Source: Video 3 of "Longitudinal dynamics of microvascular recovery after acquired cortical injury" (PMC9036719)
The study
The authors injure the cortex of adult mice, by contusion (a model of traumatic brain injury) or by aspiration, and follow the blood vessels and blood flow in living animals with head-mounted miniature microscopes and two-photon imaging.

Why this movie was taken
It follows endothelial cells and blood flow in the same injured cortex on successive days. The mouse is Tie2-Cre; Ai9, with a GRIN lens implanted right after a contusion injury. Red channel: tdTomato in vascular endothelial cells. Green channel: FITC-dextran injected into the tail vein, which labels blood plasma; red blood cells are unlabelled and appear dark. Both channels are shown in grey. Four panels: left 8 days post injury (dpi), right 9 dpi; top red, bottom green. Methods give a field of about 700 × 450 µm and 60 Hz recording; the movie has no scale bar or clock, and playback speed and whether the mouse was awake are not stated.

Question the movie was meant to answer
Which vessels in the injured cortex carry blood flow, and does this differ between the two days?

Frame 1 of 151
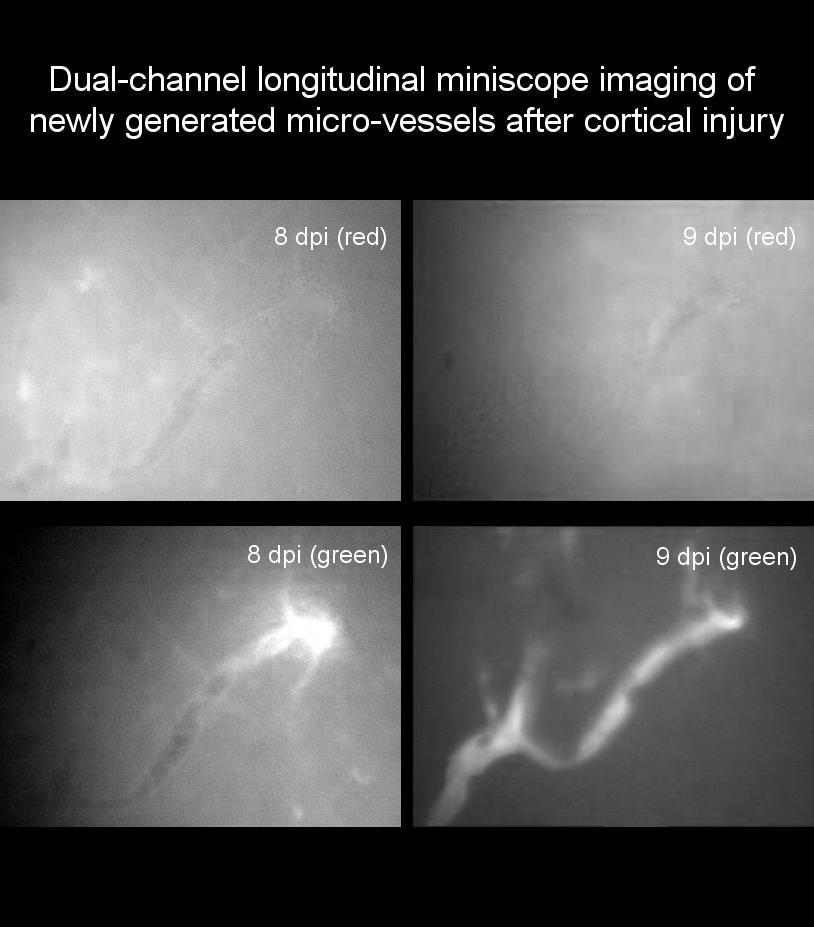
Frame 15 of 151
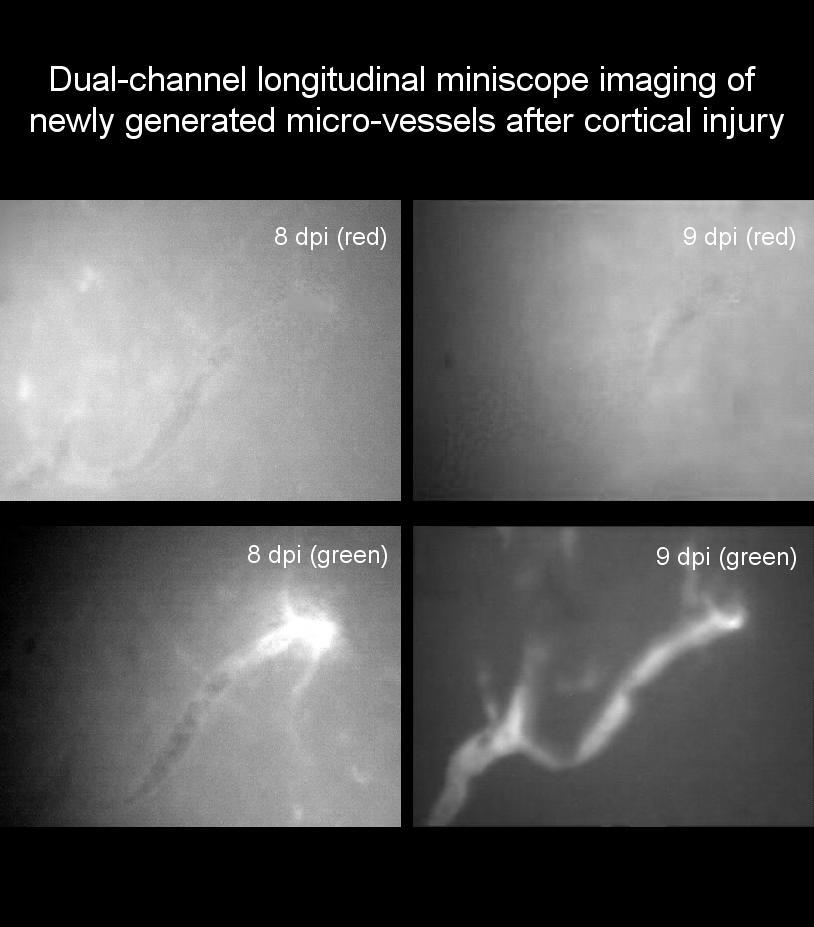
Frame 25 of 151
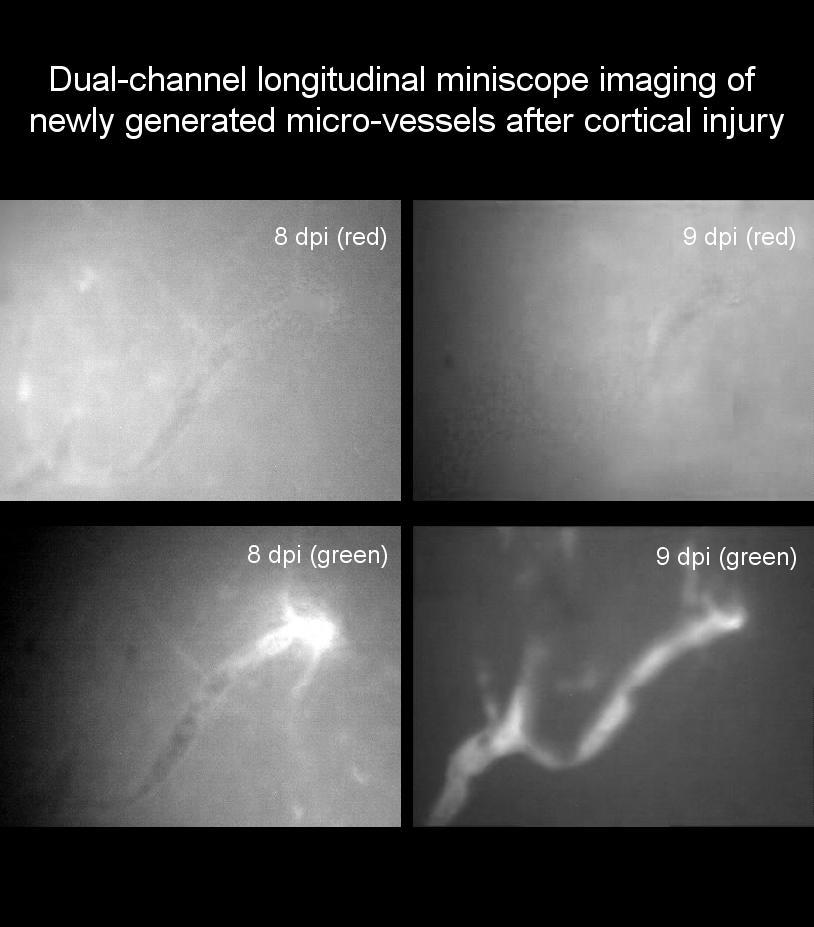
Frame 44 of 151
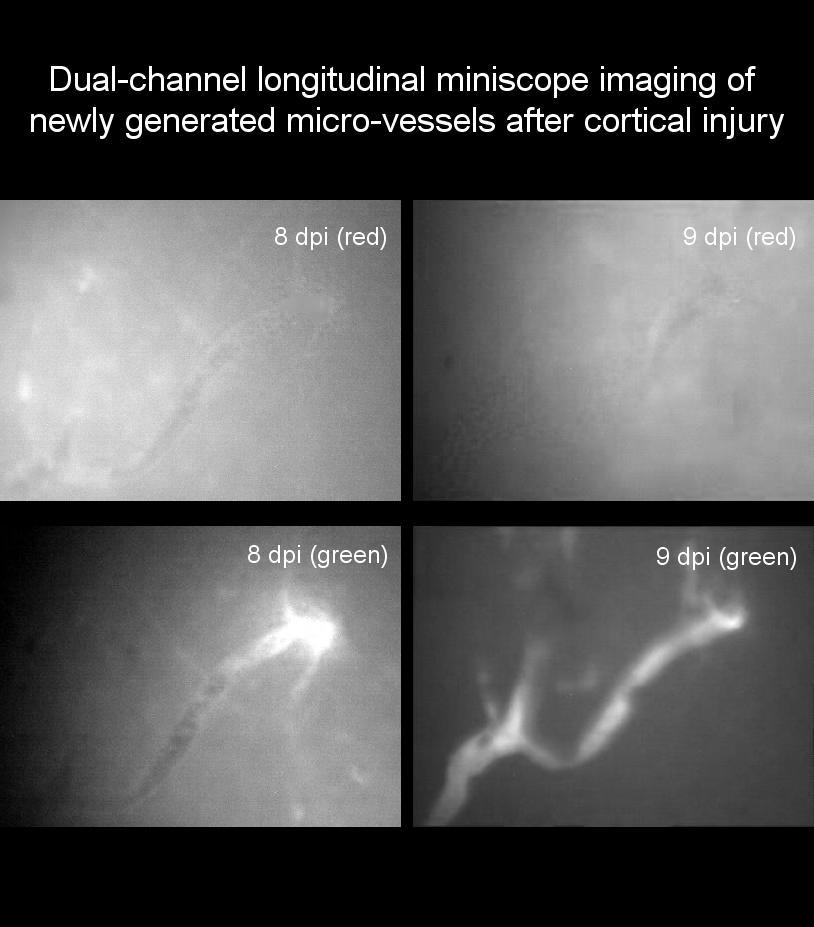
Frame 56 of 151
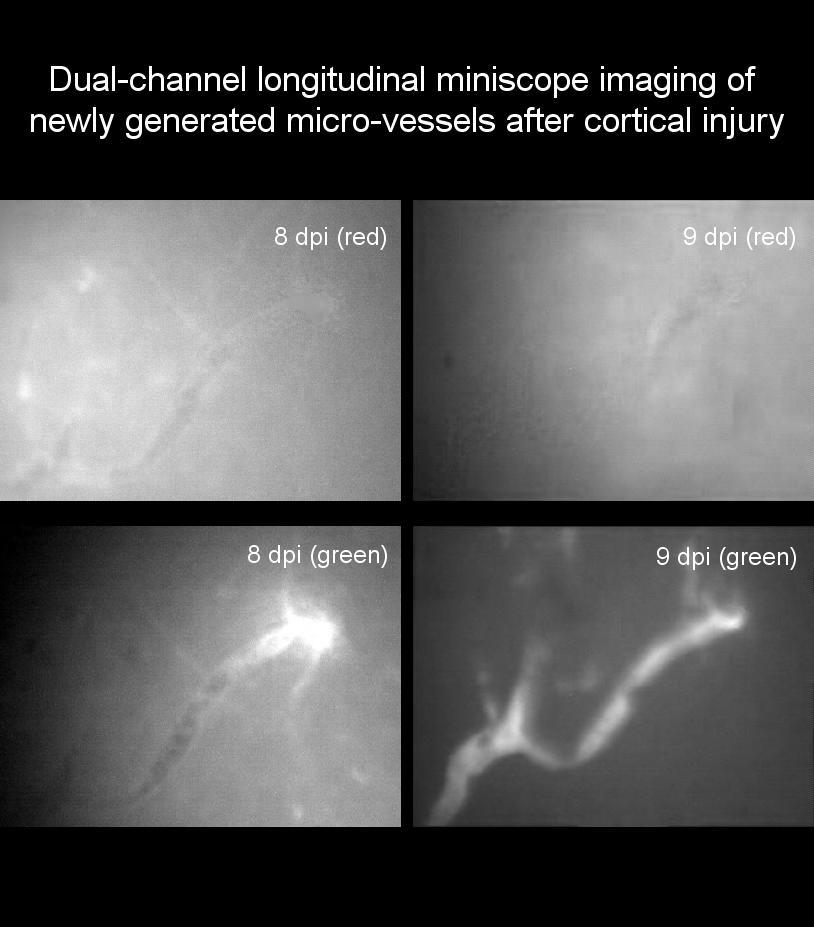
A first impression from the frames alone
The 9 dpi flow direction is opposite to what the 8 dpi picture suggests. Seen: at 8 dpi, dextran is richest at the upper end, the rocking is largest near it, and each fast push moves red cells away from it. At 9 dpi, streaks run from the neighbour's trunk through the bend toward that same upper end. Inference: the column was probably not flushed out from the end that the plasma and pulse seemed to come from. Either inflow opened from the neighbour's side, or the upper end was always the outlet. In the second case the 8 dpi plasma and pulse reached the column backwards from the draining side, or came through branches there. This moves the likely fault toward the lower end or the neighbour, but it depends on the vessel being the same on both days.

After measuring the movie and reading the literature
New brain vessel drains back toward its origin
In one vessel in a healing mouse cortex that appears to have grown out from one end, blood only rocked with a heartbeat-like rhythm on day 8, and a day later it streamed one way, back toward the end the vessel seems to have grown from.

This is one vessel in one mouse on two days. The first reader noticed that on day 8 dye and pulse seem to come from the vessel's upper end, yet on day 9 blood runs toward that end.

The day-9 part holds. Streaks run unbroken from the neighbour's trunk, through the bend, to the upper end, in the same direction in 8 of 8 segments and 6 of 6 time blocks. Irregular streaks and shifts that grow with lag make aliasing unlikely.

On day 8 the column rocks every 4.5 frames without net flow while the tissue stays still. The rhythm is present at 8 of 8 positions, barely so at the two lowest, and is strongest near the upper end, with an uneven decline. The claim that fast pushes leave the upper end was not confirmed. Three of three longer excursions go toward it. They could be breaths, but this is untested.

Fig 7 shows what the movie cannot: over days 3-7 the labelled vessel lengthens from upper right to lower left, though the tip clearly advances in only two of four intervals, and by day 8 it meets a branched neighbour. The simplest account is a sprout open at its root and not yet carrying flow at its tip. Dye and pulse then enter through the root because it is the open end, not because it is upstream. I found no reliable day-8 flow in the link: one weak green peak failed off-vessel and lag controls, although weak synthetic streaks were recoverable. Undyed or defocused flow could still be missed, so closure is inferred.

Once connected, blood drained into the root, so the root lay at lower pressure than the neighbour. Calling it venous goes further than the data: neither end is traced to an artery or vein, a backward-fed arteriolar stump fits too, and a plugged older vessel that reopened is less likely but open.

The paper reports partial then fuller perfusion, including one-day conversion in other sprouts, but not rocking or direction; its speed maps are unsigned. The other movies cannot test a repeat. Vein-led sprouting, cell migration against flow and retrograde stump perfusion are known. What remains new is one directly measured case in adult injured cortex, with a practical warning: dye entering this young sprout did not show which end would feed it. Raw 60 Hz clips, vessel tracing and more sprouts would decide it.

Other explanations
1. Arteriolar parent or cut stump at the upper end, with flow running backward into it after connection to a higher-pressure neighbour (0.25). For: retrograde flow in distal arterial stumps is printed (PMC6461656). Against: nothing decisive here.
2. Pre-existing vessel plugged low down, flushed by day 9 (0.17). For: packed red cells on day 8; tip advance in only 2 of 4 intervals, and haze or depth changes could mimic growth. Against: overall lengthening and side filopodia in Fig 7.
3. Different vessels on the two days (0.03). Against: matched shape and same-field series (Fig 7).
4. Day-9 direction from aliasing or a reversed clip (0.03). Against: checks. Reversal of that clip alone is not excluded by any test I ran.
5. Day-8 rocking is tissue motion (<0.02). Against: tissue <0.1 px.
The first reader's 'inflow opened from the neighbour's side' and 'upper end was always the outlet' are compatible; only the first half is close to shown.

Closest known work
Nearest: PMC6461656 (passages read): mouse-ear wound, sprouts only from the distal stump of cut arteries, perfused by days 6-8, retrograde perfusion of the distal stump. Same: outgrowth then unexpected flow sense, similar days. Differs: skin, arterial label, no rocking column followed to connection in the passages read.
PMC4275597 (passages read): vein-derived tip cells form arteries in regenerating zebrafish fin and mouse retina. Same: outgrowth from veins. Differs: cell tracks, not flow in one sprout.
PMC11604978 (passages read): states venous sprouts expand CNS vessels and venous cells migrate against the bloodstream. Differs: no live adult injury flow.
PMC6045577 (passages read): inflamed cornea; dextran fills extending sprouts; 76% of migrating endothelial cells move against flow. Differs: no before/after flow direction in a connecting sprout.
Left as new: in one adult injured-cortex vessel, rocking on one day and signed through-flow toward its apparent root on the next.
PMC13681361 (capillary stalling after brain injury) seen in search only, not opened.

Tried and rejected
Beat asymmetry: not significant, and its weak sign differs between methods. Pulse phase lag: zero within error. Day-8 flow in the neighbour link: red below null; green -19 px/frame peak rejected on lag, block and off-vessel controls. The day-9 red path, where flow is known, gave r 0.02, so red-channel nulls say little. Day-9 side branches: no usable direction, so whether the neighbour's trunk diverges like an arteriole is unknown. Day-9 velocity showed no clear pulse rhythm. Video 2 apparent dead end: no usable signal.

